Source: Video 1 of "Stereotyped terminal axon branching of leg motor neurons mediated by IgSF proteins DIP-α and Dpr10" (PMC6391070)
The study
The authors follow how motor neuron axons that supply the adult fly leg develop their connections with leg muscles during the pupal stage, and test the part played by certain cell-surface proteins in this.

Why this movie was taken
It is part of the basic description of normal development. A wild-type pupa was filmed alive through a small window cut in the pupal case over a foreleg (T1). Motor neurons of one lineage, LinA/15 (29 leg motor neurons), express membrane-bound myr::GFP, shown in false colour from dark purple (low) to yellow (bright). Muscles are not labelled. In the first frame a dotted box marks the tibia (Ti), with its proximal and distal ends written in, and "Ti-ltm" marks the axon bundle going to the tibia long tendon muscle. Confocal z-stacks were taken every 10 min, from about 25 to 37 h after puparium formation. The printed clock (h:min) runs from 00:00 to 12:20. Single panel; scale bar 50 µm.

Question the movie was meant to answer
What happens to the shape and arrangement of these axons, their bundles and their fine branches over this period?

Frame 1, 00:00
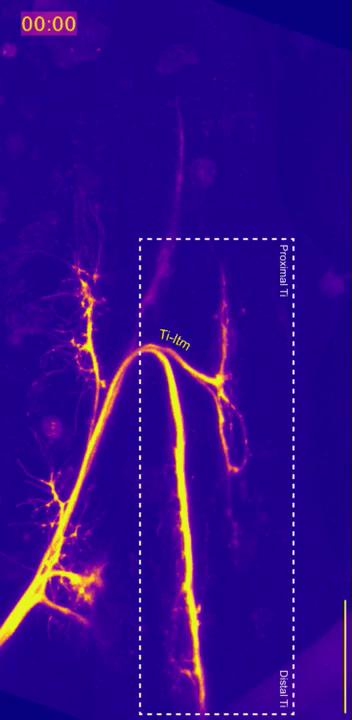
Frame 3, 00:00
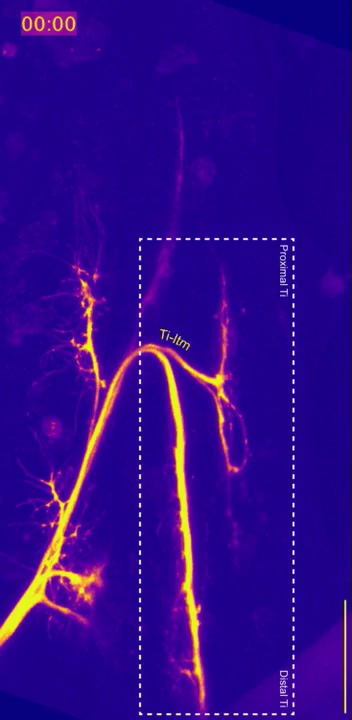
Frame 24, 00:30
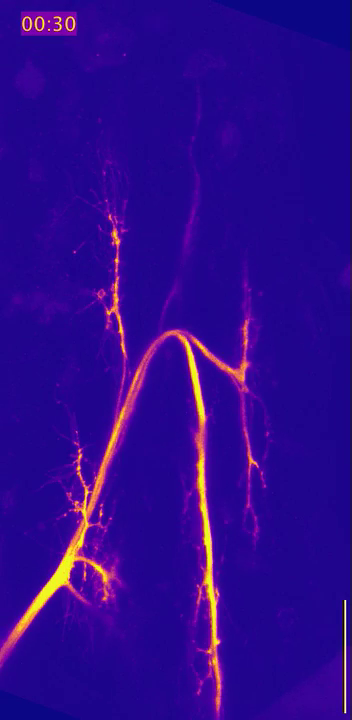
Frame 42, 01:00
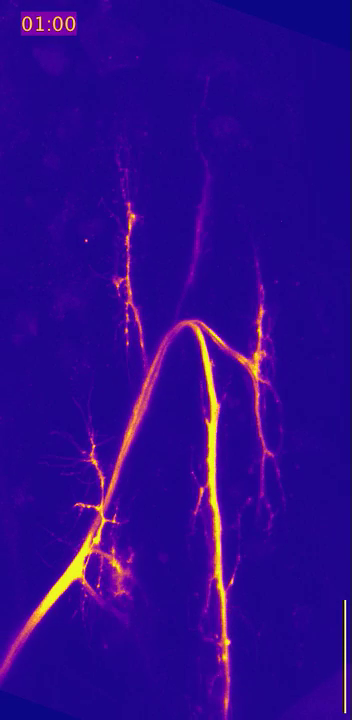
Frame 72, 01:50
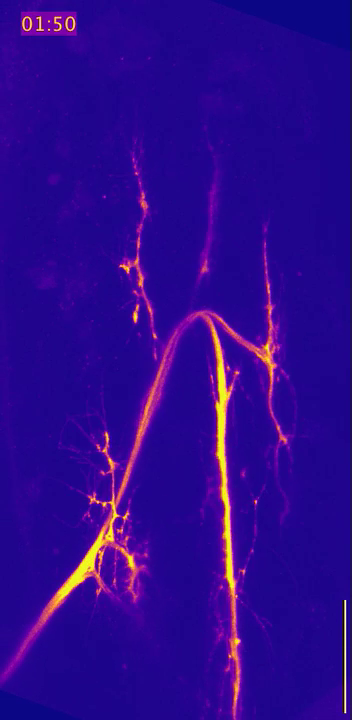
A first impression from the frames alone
A dim, unbranched strand lies ahead of the advancing bend, shortens as the bend approaches, and may be left behind it. Seen: from the first stack a dim, smooth strand without filopodia runs from beside the bend toward the knee, very roughly 90-100 µm long early on. About half of that is visible ahead of the bend by 06:00-07:20. From about 08:20 a faint process lies beside the femoral trunk, behind the crest. My notes never explained it. Inference: it could be a deep motor branch, a tendon or glial strand, or a sensory nerve with weak driver activity. If it is anchored at the knee and joined to the bend, it could be a track or tether for the bend's advance. Continuity between the early and late strands is not proven.

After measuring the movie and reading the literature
The dim strand is a known muscle nerve
A faint thread ahead of the bending leg nerve is very probably the ordinary motor branch to a muscle near the knee, which another figure of the same paper shows and labels; late in the film it seems to shorten only because the bend moves past it.

Three tests that would settle this cannot be run on a projected movie: the depth of the strand, a muscle label in the same leg, and a laser cut. Everything measured comes from one leg.

During pupal life the leg nerve makes a hairpin: up the femur, over a bend, down the tibia. As the leg extends, the bend moves towards the knee. The first reader saw a dim strand ahead of it and wondered whether it is a track or tether.

The strand is real, but not smooth or unbranched. It carries short spikes, and its tip forks into fine processes between about two and four and a half hours. The late process inside the bend is a junction, with one arm beside the trunk in line with the strand and another running down. The saturated trunk hides the crossing, so their continuity is inferred.

Late in the movie the strand does not shorten. Junction to tip averages 64.5 µm in 20 stacks (58-71 µm; slope -0.3 ± 0.8 µm/h), with the junction placed by algorithm. Meanwhile the bend moves away from the junction at 13 µm/h, which accounts for the loss of length ahead of it. A stricter tip rule gives a slope of 1.9 ± 1.4 µm/h, so the result is not one of shortening either way.

The earlier phase is less clear. At 04:00-04:40 junction to tip was 78-112 µm, or 58-90 µm with brightness-adjusted tips. The strand blurs and dims then, so I cannot separate real shortening from lost signal.

Its identity is largely answered by the source paper. Figure 4B, a fixed foreleg at 25 h with all motor neurons and muscle nuclei stained, shows a long thin branch ahead of the bend, lying on a muscle, labelled Tirm, the tibia reductor. Its place, shape, inner root and length (about 110 µm by eye) match the movie's strand (112 µm). This lineage supplies that muscle in the adult (PMC2737123). Figure 1B shows the strand itself without a label. One point counts against a firm name: the movie has a second, brighter distal femoral branch, where Figure 4B writes Tilm, a muscle not listed for this lineage.

Video 2 shows dim branched processes inside the bend at 40-45 h, consistent with a branch that has been passed. The other movies opened cannot test it.

A tether is unlikely but not excluded, because force was not measured. What remains is a small detail: in this leg, a motor branch of constant length is overtaken by the bend.

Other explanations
1. Track or tether for the bend: about 3%. Against: constant node-to-tip in 20 late stacks; root lies inside the bend, not on its crest. For: no forces measured, and early shortening is not excluded.
2. Off-lineage sensory axon: about 3%. For: other labelled cells occur. Against: no cell body on the strand, and a motor branch of the same shape and place is labelled in Figure 4B.
3. Tendon or glia: about 2%. For: apodemes run through the femur (PMC4740448). Against: filopodia, forks, neuroblast lineage label.
4. Early and late strands are different branches: about 12%, overlapping with the main reading. For: a second small inner branch appears near the crest from k53.
5. Imaging artefact: under 2%. It moves with tissue and changes shape over many stacks; but focus loss does affect its visible length at 04:10-06:00.

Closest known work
Nearest: PMC6391070 (source, opened), Figure 4B: the same branch in place, shape and age, named Tirm; a fixed leg with all motor neurons labelled, no time course.
PMC2737123 (opened): LinA/15 supplies ltm2, distal femoral tirm and tibial muscles; adult only.
PMC8209334 (opened): pupal and pharate femoral motor sprouts on Side-expressing muscles; no moving bend.
PMC4805548 (opened): proximal femoral and distal tibial branches; nothing on tirm in the passages found.
PMC4740448 (opened): femoral apodemes; no nerve.
Left as new: only the constant node-to-tip length while the bend passes, in one leg. 7 searches found no tether or track for this bend.

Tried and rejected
Automatic crest detection failed as trunk brightness varies; hand seeds refined on the ridge were used. The early node (k24-28) was left out of the slope fit because node and tip were uncertain; its values (58-112 µm by method) are reported as evidence against a constant length over the whole movie. The first fit used k42-54 and hand nodes; repeating it with all late stacks and automatic nodes gave the same result. Video 3 was rejected as a negative control.

